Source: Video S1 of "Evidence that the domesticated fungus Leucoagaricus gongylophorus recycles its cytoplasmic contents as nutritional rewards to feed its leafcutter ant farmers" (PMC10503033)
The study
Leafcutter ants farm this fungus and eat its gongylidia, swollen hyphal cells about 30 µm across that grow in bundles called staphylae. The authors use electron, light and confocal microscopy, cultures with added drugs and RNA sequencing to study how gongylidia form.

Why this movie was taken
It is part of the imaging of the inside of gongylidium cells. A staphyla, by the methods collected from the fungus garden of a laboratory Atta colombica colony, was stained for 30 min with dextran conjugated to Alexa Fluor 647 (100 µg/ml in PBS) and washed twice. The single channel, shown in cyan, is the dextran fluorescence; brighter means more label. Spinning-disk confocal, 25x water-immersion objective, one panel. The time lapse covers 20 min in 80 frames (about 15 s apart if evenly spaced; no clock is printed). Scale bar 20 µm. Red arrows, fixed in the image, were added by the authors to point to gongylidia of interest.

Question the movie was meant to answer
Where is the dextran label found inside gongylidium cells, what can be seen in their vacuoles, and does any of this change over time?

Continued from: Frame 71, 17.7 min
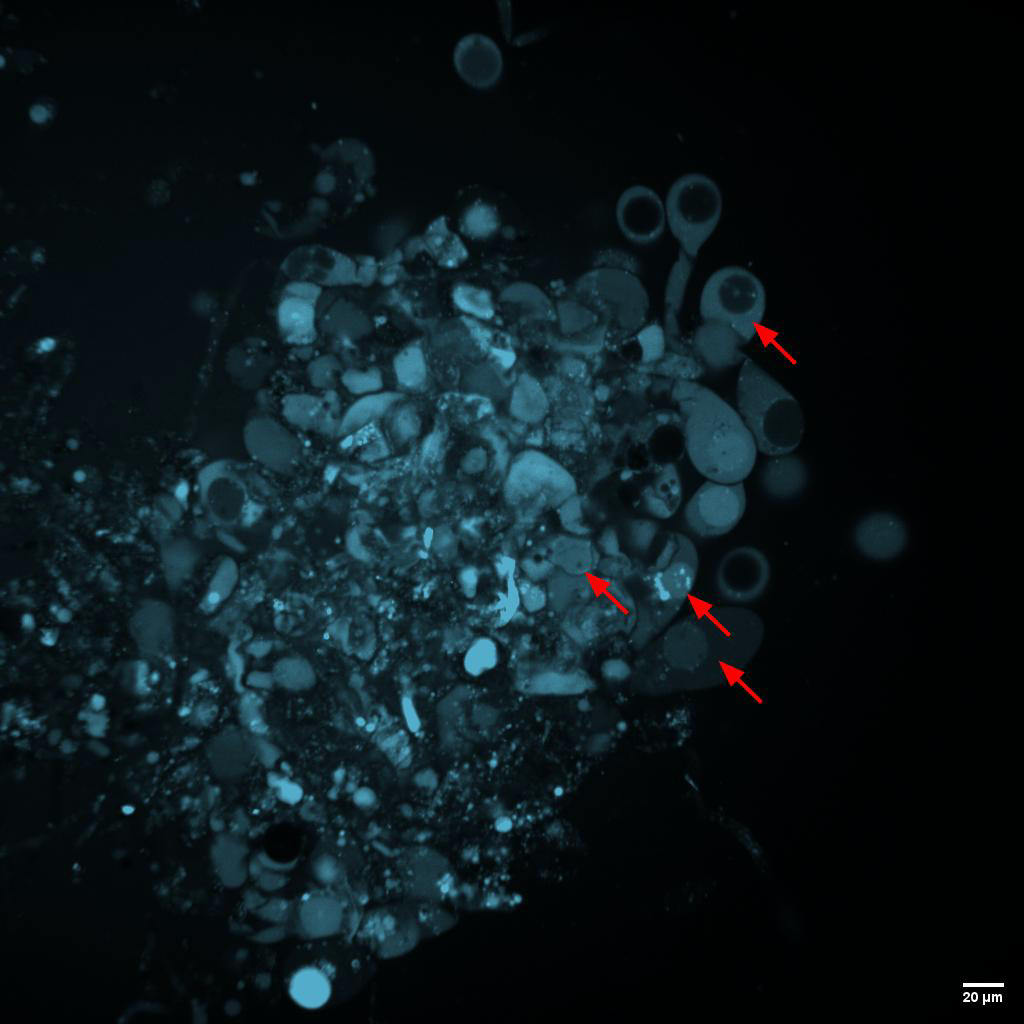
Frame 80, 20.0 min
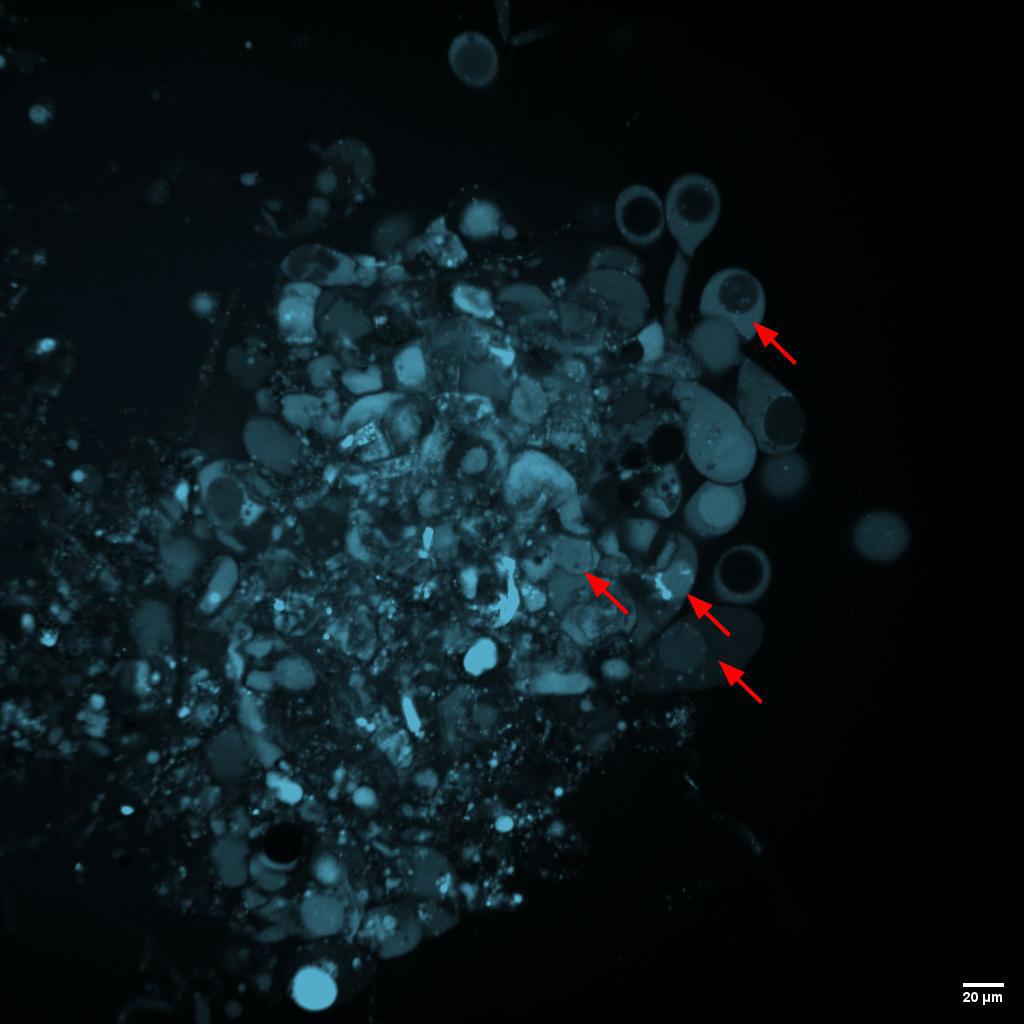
The vacuole that opened near 17 min keeps gaining dextran. It rises further to roughly half to three-fifths of its cytoplasm's level while the cytoplasm goes on dimming, so label is probably still equalising through a damaged but not absent membrane. No new cell or vacuole in the centre fails abruptly: the once very bright central gongylidium only continues its slow fade, as do many cells, through bleaching, slow loss or focus drift.

Elsewhere the vacuoles still exclude dextran, including those of the outermost gongylidia, so over 20 minutes vacuole failure remains local, with no general slow filling. In the outermost arrowed cell, the few remaining pale bodies lie mostly near the vacuole's margin. In the elongated arrowed cell, specks continue to change places within the round, labelled vacuole, while the rod-shaped clump beside it stays put; the two behave as free and fixed material. The lowest arrowed cell's vacuole remains distinctly brighter than its cytoplasm and holds its size. The movie thus shows where dextran sits and that vacuolar cargo moves, but not how the label entered.

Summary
Gongylidia are swollen hyphal cells, many with a large vacuole enclosed by cytoplasm. They carried dextran from the first frame, in unequal patterns: labelled cytoplasm around a dark vacuole, a moderately labelled vacuole with a brighter rim, or a vacuole brighter than its surroundings. Nearly all dark vacuoles stayed dark for 20 minutes, so their membranes kept acting as barriers. Overall signal fell by about 30%, probably through bleaching, focus drift and some loss.

Vacuolar contents kept moving. In the outermost arrowed cell, pale particles rearranged in a dark lumen. In the elongated arrowed cell, bright specks kept changing places inside a round, labelled vacuole, while a bright clump beside it stayed put and slowly became rod-shaped.

Some cells changed abruptly. Three labelled cells dimmed (from 0.5 to 1.3, at 7.6 and from 13.7 to 14.4 min; the first two also shrank), and one dark vacuole suddenly gained label between 16.5 and 17.0 min, then kept filling. Membrane failure is likely for the vacuole and possible for the others. Three rimmed gongylidia, the middle arrowed one included, lost most rim contrast by about 10 min. Gongylidia coming into view at the cluster's edge reflect focus drift, not growth.

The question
The movie answers partly. Dextran signal lies in the cytoplasm of many gongylidia and in some vacuoles, while other vacuoles exclude it (0.0 min, still at 20.0). Vacuoles can hold pale particles (outermost arrowed cell), bright specks (elongated arrowed cell) or a dark spot (lowest arrowed cell, about 9 to 16 min). The lowest cell's labelled vacuole emerges from a speckled patch by about 5 min and stays brighter than its cytoplasm to the end.

Contents rearrange throughout, but vacuoles show no general filling. Entry happened before imaging, so endocytosis is not shown, and without an unstained control autofluorescence may contribute.

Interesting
1. Many gongylidia have diffusely labelled cytoplasm around a dark vacuole. Fluid-phase endocytosis should confine dextran to vesicles and vacuoles, so this could mean a leaky plasma membrane with an intact vacuole, or autofluorescence. The pattern is clear; its cause is uncertain. Test with unstained staphylae, a viability dye and dextrans of several sizes.

2. One inner-flank vacuole jumped to about a third of its cytoplasm's level within about 30 seconds near 17 min, then rose slowly to roughly half or a little more by 20 min, while the cytoplasm dimmed and other vacuoles stayed dark. The vacuole membrane may have partly opened, perhaps through harvesting damage, light stress or programmed lysis. I am fairly confident of the transfer, less so of the cause. Test with a vacuole-membrane dye, fast z-stacks and different light doses.

3. The elongated cell keeps two kinds of bright material: mobile specks inside a labelled vacuole and a nearly fixed clump outside it. The specks may be vesicles or aggregates delivered by endocytosis or autophagy and free in vacuolar fluid; the clump may be cytoplasmic or in another compartment. The difference in movement is clear; identities are not. Track both in 3D, with and without actin or microtubule inhibitors, and label membranes to see what encloses each.

